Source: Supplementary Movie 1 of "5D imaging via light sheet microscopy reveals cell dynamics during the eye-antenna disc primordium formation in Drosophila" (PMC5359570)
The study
The authors film living Drosophila embryos by dual-illumination light sheet microscopy to follow the cells of the eye-antenna disc primordium, the embryonic precursor of the larval disc that forms the adult eyes, antennae and head capsule. They use two fluorescent reporters to track these cells in three dimensions.

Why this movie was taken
It is the basic long-term recording of one embryo, from about stage 13 to stage 16, covering the dorsal half of the head region. Magenta (en) is en-GAL4 driving UAS-H2B-RFP, a nuclear label in engrailed-expressing cells, which are not limited to the primordium. Green (CD) is CD-GFP, driven by an enhancer of the eye gone gene and used as the primordium marker; some other tissues also express it. Single panel, 3D volume rendering, imaged from the dorsal side. One stack every 3 min, each taken within 40 s, at 25 °C; the printed clock runs from 0 to 333 min. Background grid 20 µm.

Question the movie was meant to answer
Where and when do the two reporters appear in the head region, and how do the labelled cells move over time?

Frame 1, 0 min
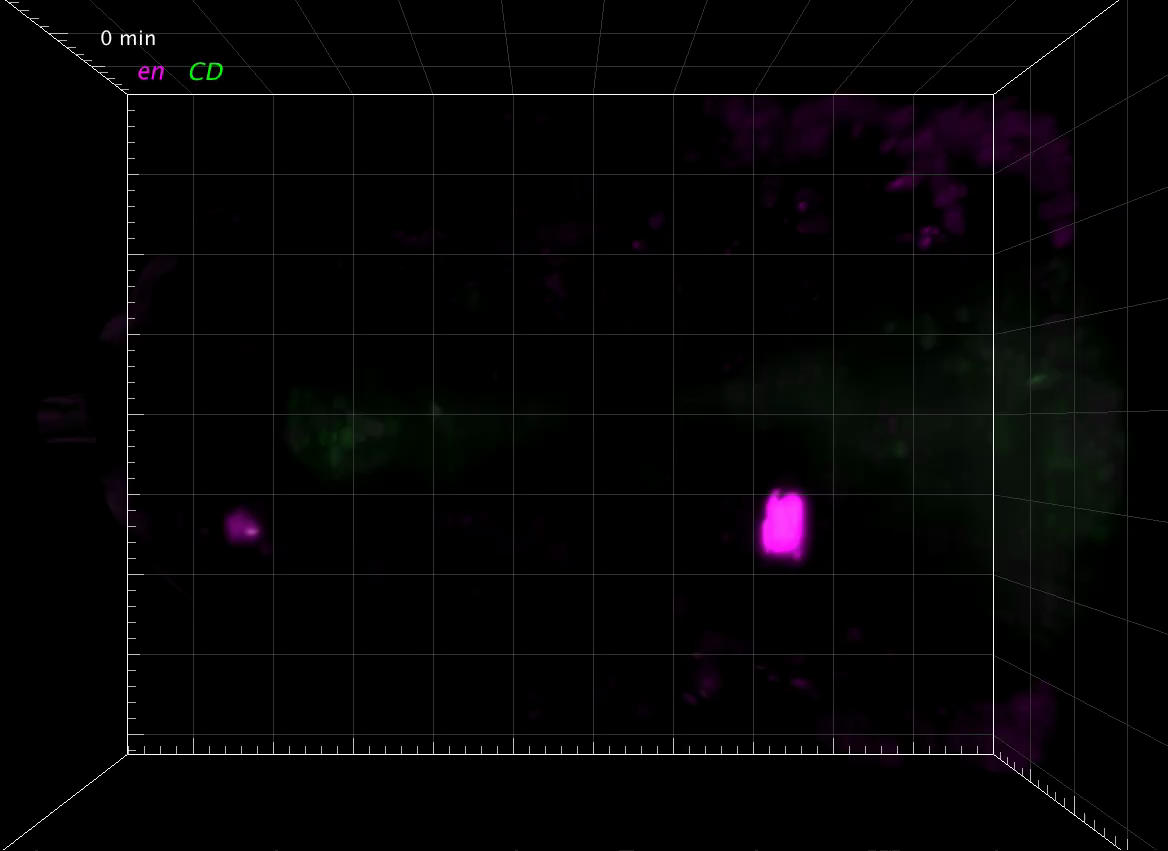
The eye-antenna disc primordium is a small group of embryonic head ectoderm cells set aside to build the adult eyes, antennae and head capsule. It is usually thought to gather cells from several head segments, although an origin from the antennal segment alone has also been argued (PMC9836018). From other work, around stages 13 to 16 it is carried inward as the head involutes and the dorsal epidermis closes behind it. Engrailed normally marks posterior compartments, so en-driven H2B-RFP provides segmental landmarks as nuclei, while CD-GFP reports eye gone enhancer activity in the primordium and some other tissues. The movie asks when these populations become visible and how tissue movement rearranges them.

At the start, about stage 13, neither reporter resolves a compact, paired primordium. Weak en-positive patches lie along the flanks, probably trunk and posterior head epidermis. Scattered dim en-positive nuclei lie just ahead of them on both flanks, where the authors' cell tracks of this embryo place the first en-expressing primordium cells, so part of the primordium is probably present already but inconspicuous. CD-GFP is faint, with a small midline patch toward what is probably the anterior end and a diffuse haze at the opposite end, where yolk autofluorescence under the still-open dorsal side may contribute. The intense block beside the midline, roughly 10 by 17 µm, is too large and uniform for a single nucleus and is probably not labelled tissue.

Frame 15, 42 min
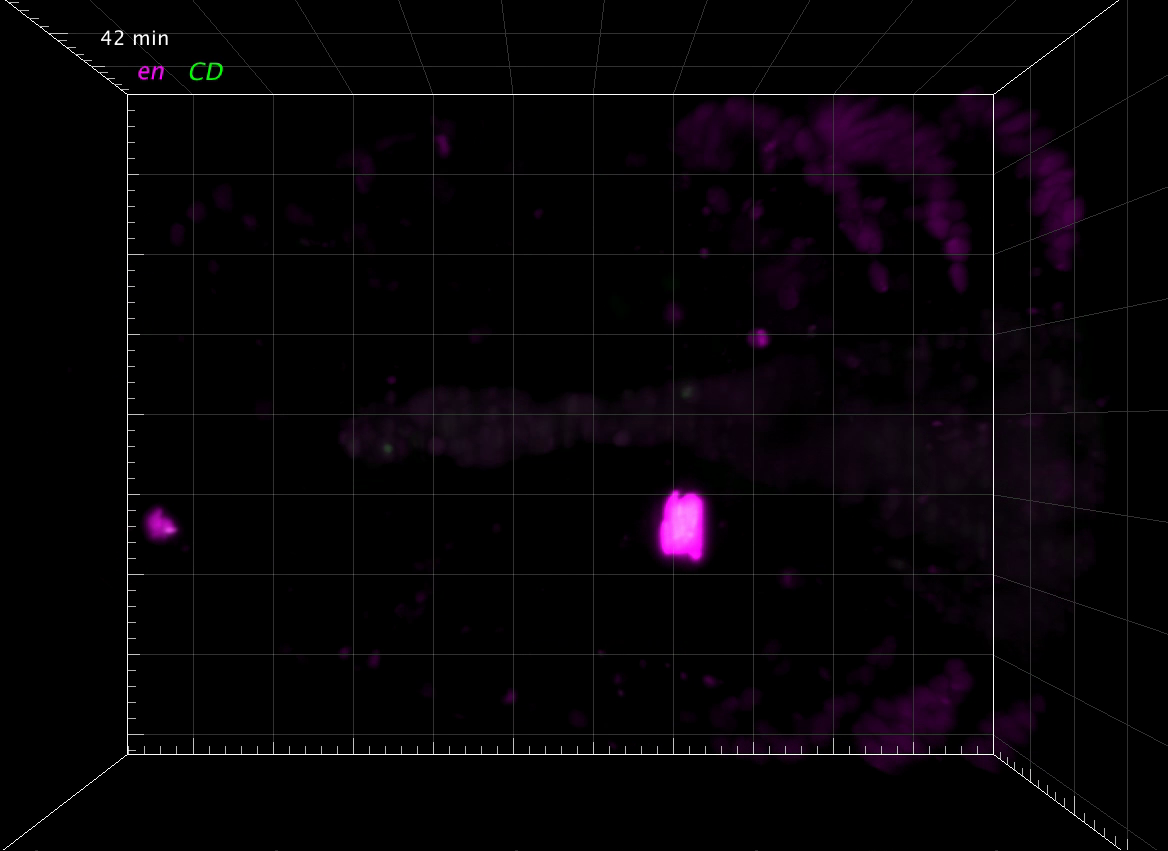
The flanking epidermis is extending dorsally, consistent with dorsal closure. En-positive nuclei, patchy at first, now form three separate rows on one flank, and the row tips lie roughly 10-15 µm nearer the midline. The patch on the opposite flank also moves slightly inward, arguing against simple rolling. In other embryos, amnioserosa contraction, a leading-edge actomyosin cable and zippering drive this advance. The rows also shift about 25 µm anteriorly, but the bright block and the anterior spot shift similarly, so drift may explain most of that.

A pair of bright en-positive bodies runs ahead of the row tips toward the midline, appearing as one spot by 42 min; they may be macrophages carrying engulfed nuclei. Weak scattered en-positive spots also become visible in the head.

No paired CD-GFP primordium has emerged. The early midline patch was probably not primordium: its signal faded into a granular band faint in both channels, more consistent with yolk or gut autofluorescence.

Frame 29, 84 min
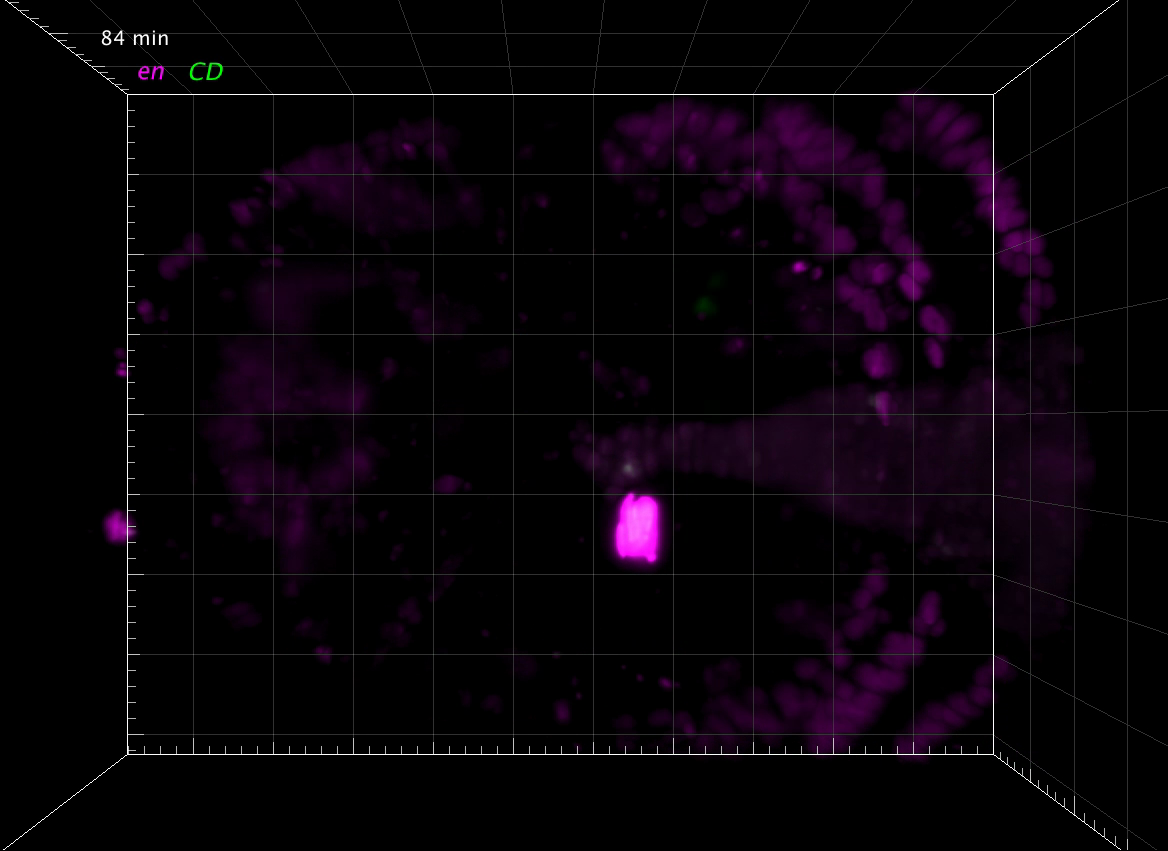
Dorsal closure is well under way, with both flanks now contributing: the patch on the second flank has resolved into en-positive rows, and the foremost rows from the two sides are about 40 µm apart. On the first flank the foremost row leads, its tip advancing about 30 µm, mostly before 69 min, against less than 20 µm for the rows behind. Its nuclei are strung out singly near the midline, probably reflecting stretching or rearrangement of leading cells. This row may contribute to the dorsal ridge.

The granular midline body withdraws about 55 µm posteriorly although the drift is anterior, fitting yolk leaving the head as the midgut encloses it, and excluding fixed head tissue.

Diffuse en signal strengthens in the anterior head from about 57 min, suggesting accumulating H2B-RFP in deeper or weakly expressing cells. A faint CD-GFP patch, lateral to the midline and anterior to the rows, persists and brightens slightly, with no partner yet on the opposite side. It is probably not primordium: in the authors' tracks of this embryo the first primordium cell to gain CD-GFP, at 78 min, lies much farther out on the flank, among dim en-positive nuclei.

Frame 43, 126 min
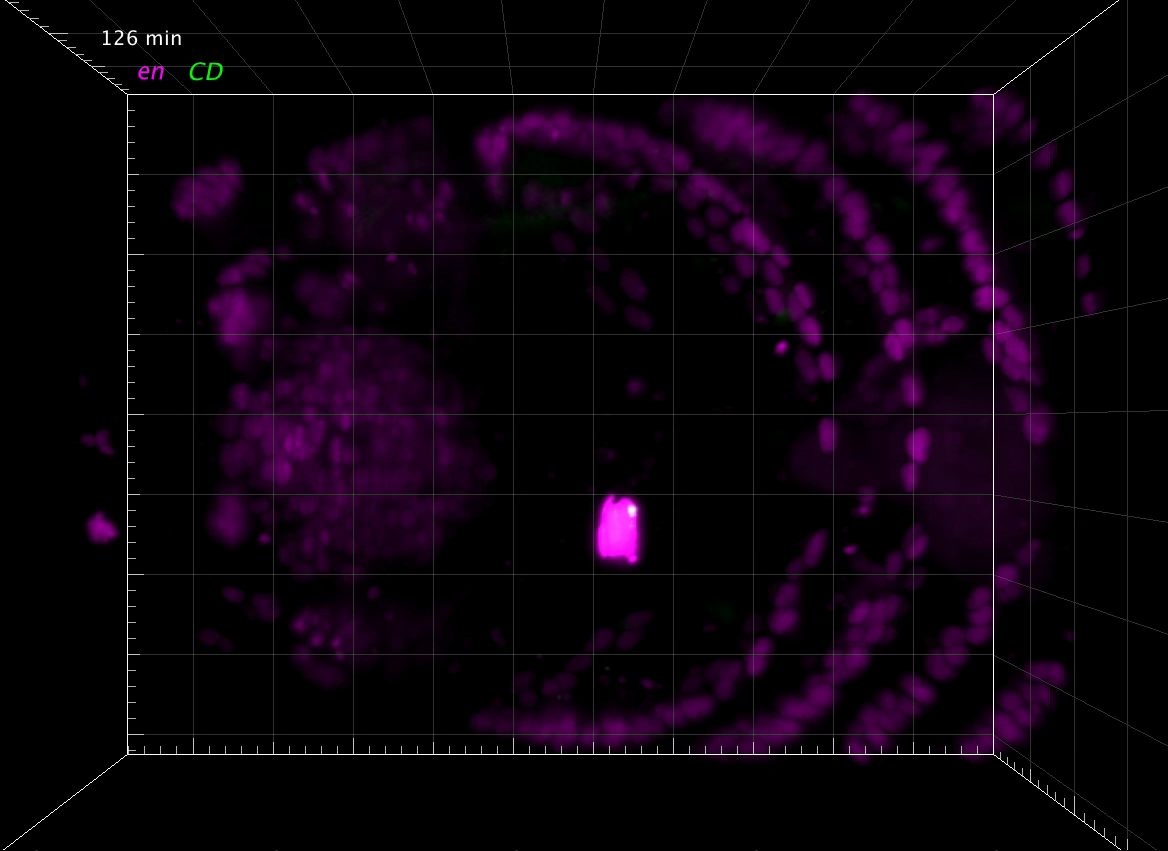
The dorsal epidermis is nearing closure and now also advances forward over the head. Opposing tips of the second en-positive row close from roughly 60 to 17 µm, overtaking the foremost row (about 42 to 27 µm). Gaps shrink through continued dorsal extension, with nuclei ending in single file, as expected of cells elongated toward the midline.

The foremost row's lateral end on the first flank moves anteriorly about 34 µm, faster after 111 min, while the bright block shifts only 5 µm; this exceeds drift and fits early dorsal ridge advance in head involution. Yolk withdraws another 50 µm or so in the opposite direction.

Ahead of that row, a string of dim en-positive nuclei on each flank moves forward and dorsally, by about 30 µm between 96 and 126 min, forming mirror-image groups. The authors track these as the en-expressing primordium cells, so the paired primordium first becomes recognisable here by en rather than by CD-GFP. En-positive nuclei also resolve within a rounded anterior midline mass, possibly clypeolabrum.

The CD-GFP patch drifts about 20 µm posteriorly toward the foremost row and gains a faint counterpart on the other flank from about 108 min. The pair lies behind the tracked primordium cells, so it is probably other deep tissue.

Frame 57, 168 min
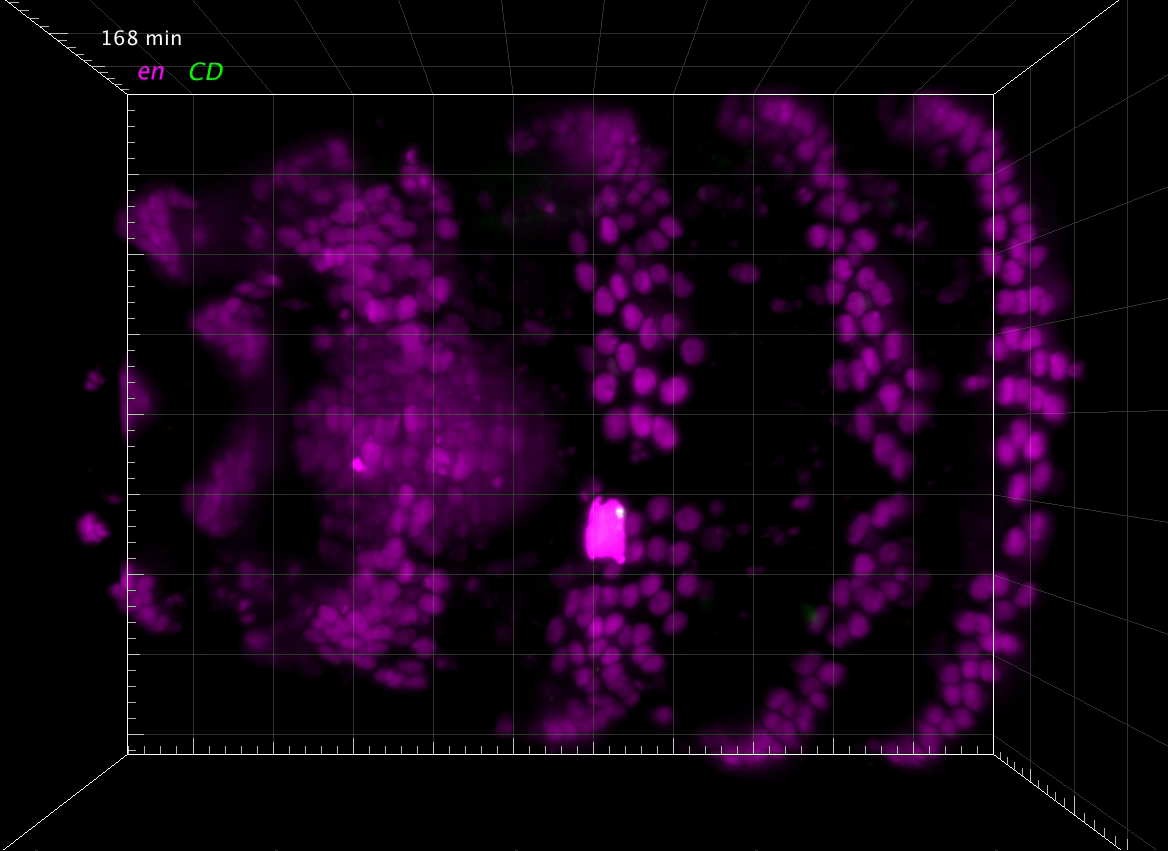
Head involution is now under way: the dorsal epidermis sweeps forward over the head while the rounded midline mass, probably clypeolabrum, retreats beneath it. The foremost en-positive row, which the authors label dorsal ridge, advances about 100 µm near the midline, fastest at about 132-147 min (roughly 3 µm/min), then overlaps that mass. The mass moves about 20 µm posteriorly. The second row follows by about 70 µm and the third by about 40 µm, so spacing between rows widens, suggesting graded stretching that drift or simple pitching of the embryo would not produce.

This sweep covers the primordium. The dim en-positive nuclei on both flanks still lie in front of the dorsal ridge at 135 min; its edge reaches them at about 138-144 min and they disappear beneath it. The authors' tracks put their complete invagination at 162 min.

Dorsal cells outpace the lateral ends, straightening the arcs. Rows once single file near the midline become several nuclei wide, probably as cells relax and rearrange after dorsal extension, although small midline gaps remain.

Both faint posterior CD-GFP patches persist, one per flank and nearly 80 µm apart. They shift about 20 µm posteriorly while epidermis passes forward over them, which favours deep, paired tissue over single wandering cells.

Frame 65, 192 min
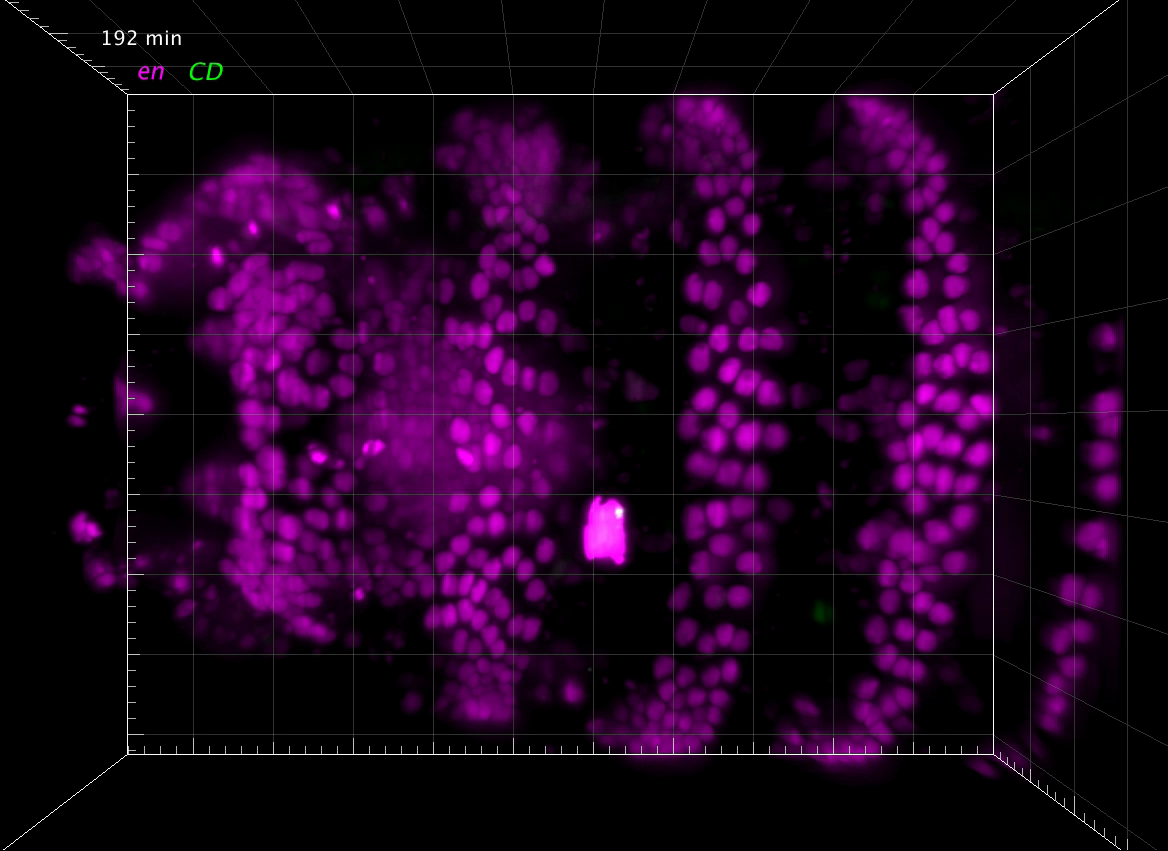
The dorsal epidermis has now sealed across the head-trunk boundary and keeps sliding forward as a nearly continuous sheet. The midline gaps in the second to fourth en-positive rows close, and their nuclei form bands several cells wide with no obvious break. Near the midline, the foremost row advances about 30 µm, slower than its earlier peak, while the second and third move about 35-40 µm and the fourth about 20 µm. Stretching therefore shifts to the gap between the third and fourth rows, and a fifth row comes into view. The probable clypeolabrum slips roughly 10 µm posteriorly and now lies beneath the second row, consistent with deeper involution.

The first CD-GFP signal attributable to the involuted primordium appears. Very faint cells lie on both sides of the probable clypeolabrum near its rear, clearest at 186-192 min once the second row has passed, and they match cells the authors track as primordium. They carry both reporters and lie in the gap between two epidermal rows, so overlap with surface nuclei is unlikely and co-expression is favoured.

The brighter posterior CD-GFP pair barely moves. It is probably other deep tissue; eye gone is also expressed in the developing salivary duct (PMC10820837), which is one possibility. Small bright en-positive bodies in the head may be dying nuclei or macrophage cargo.

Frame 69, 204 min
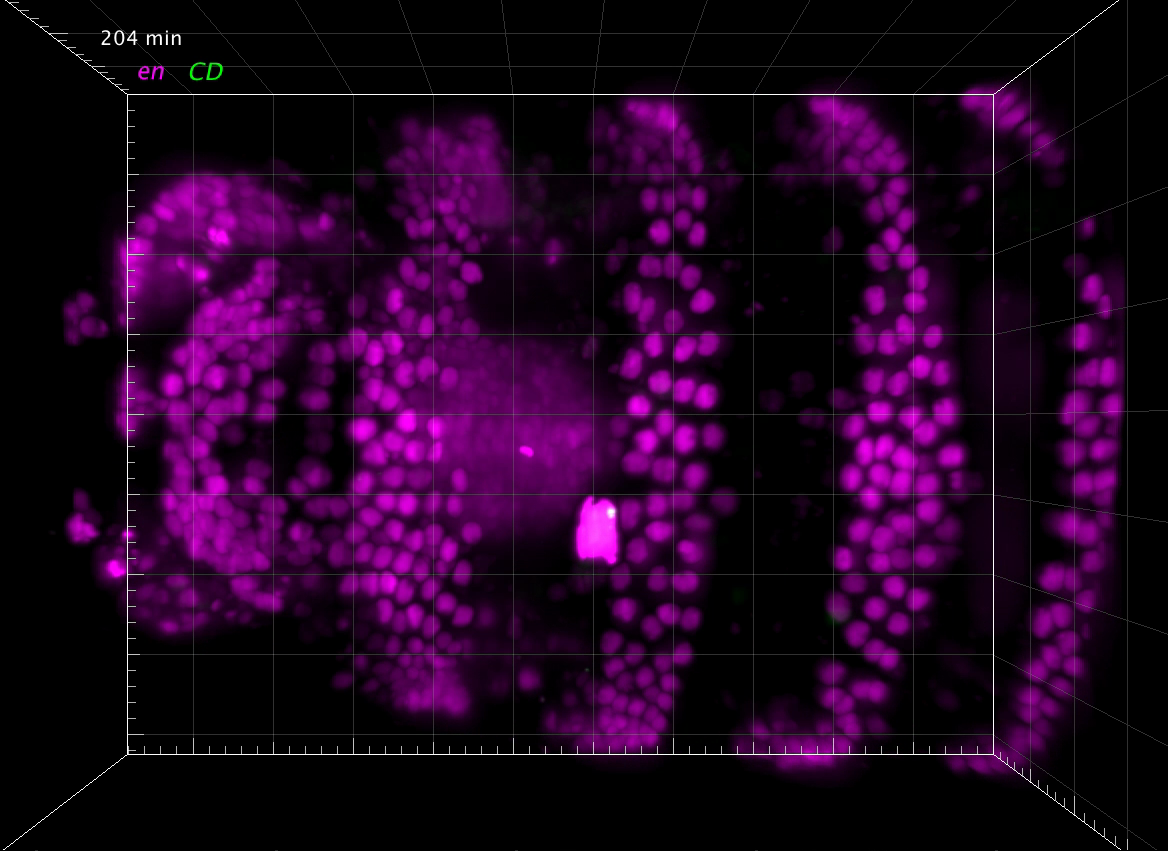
Head involution continues, with the steepest opposition now beneath the second en-positive row. Near the midline this row advances about 20-22 µm, while the foremost and third rows move about 15 µm and the fourth about 12 µm. The probable clypeolabrum slips roughly 10 µm the other way, so the second row clears it and the mass now lies between the second and third rows. The bright block moves only about 2 µm, so this is tissue sliding, not drift.

The second row catches up with the foremost and pulls away from the third. Its nuclei pack into a denser band four to five cells wide, probably by convergence and rearrangement, as no divisions are resolved. The foremost row, nearly straight before, bows forward at the midline and frames an en-negative centre, as expected if the dorsal ridge is wrapping over the head.

The faint CD-GFP primordium cells on either side of the probable clypeolabrum slip about 7 µm posteriorly with it, while the third row slides forward over them. The primordium therefore already travels with the deep tissue, although too dimly to show its full shape. The fourth row reaches the separate posterior CD-GFP spot on one flank, which does not advance with it, supporting a deeper position.

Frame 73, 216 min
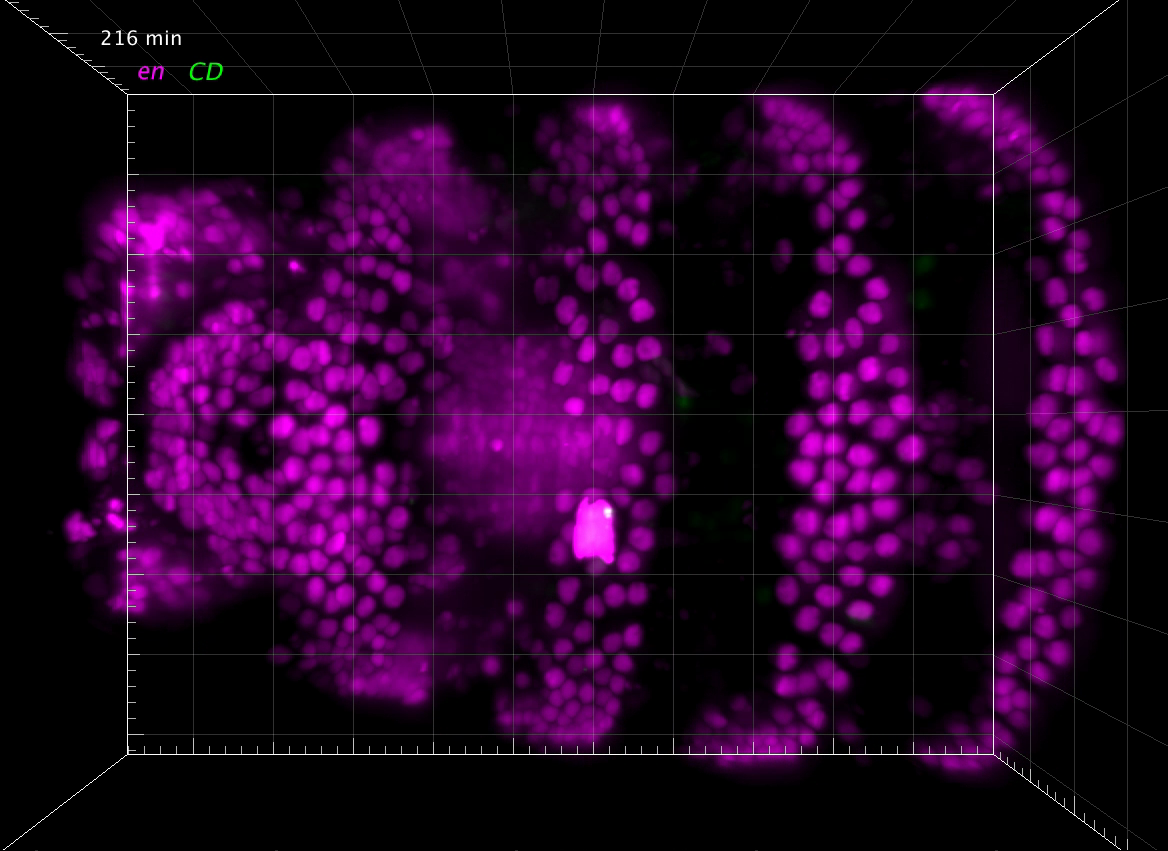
The foremost en-positive row has nearly stalled, and the epidermis behind is piling into it. Its front edge gains only about 4 µm near the midline, while the second row advances about 17 µm, the third about 15 µm and the fourth about 12 µm. The first two rows now meet around a closed ring, and the en-negative centre shrinks to roughly half its former width. The dorsal ridge is probably nearing the front of the head, with its margin tightening around the infolding tissue, perhaps the entrance to the forming frontal sac.

The probable clypeolabrum keeps slipping several micrometres posteriorly as the third row slides forward over its rear. Dim nuclei emerge behind the fourth row, as expected of deeper cells uncovered when it passes. Small bright en-positive bodies over the mass change position and number within minutes, favouring debris carried by macrophages over fixed nuclei.

CD-GFP now extends into a short streak behind the third row on one side of the probable clypeolabrum and a fainter strand on the other, the beginnings of two primordium arms. The streak also carries some en signal although no epidermal row covers it, again favouring co-expression. The separate posterior spots remain lateral to these arms.

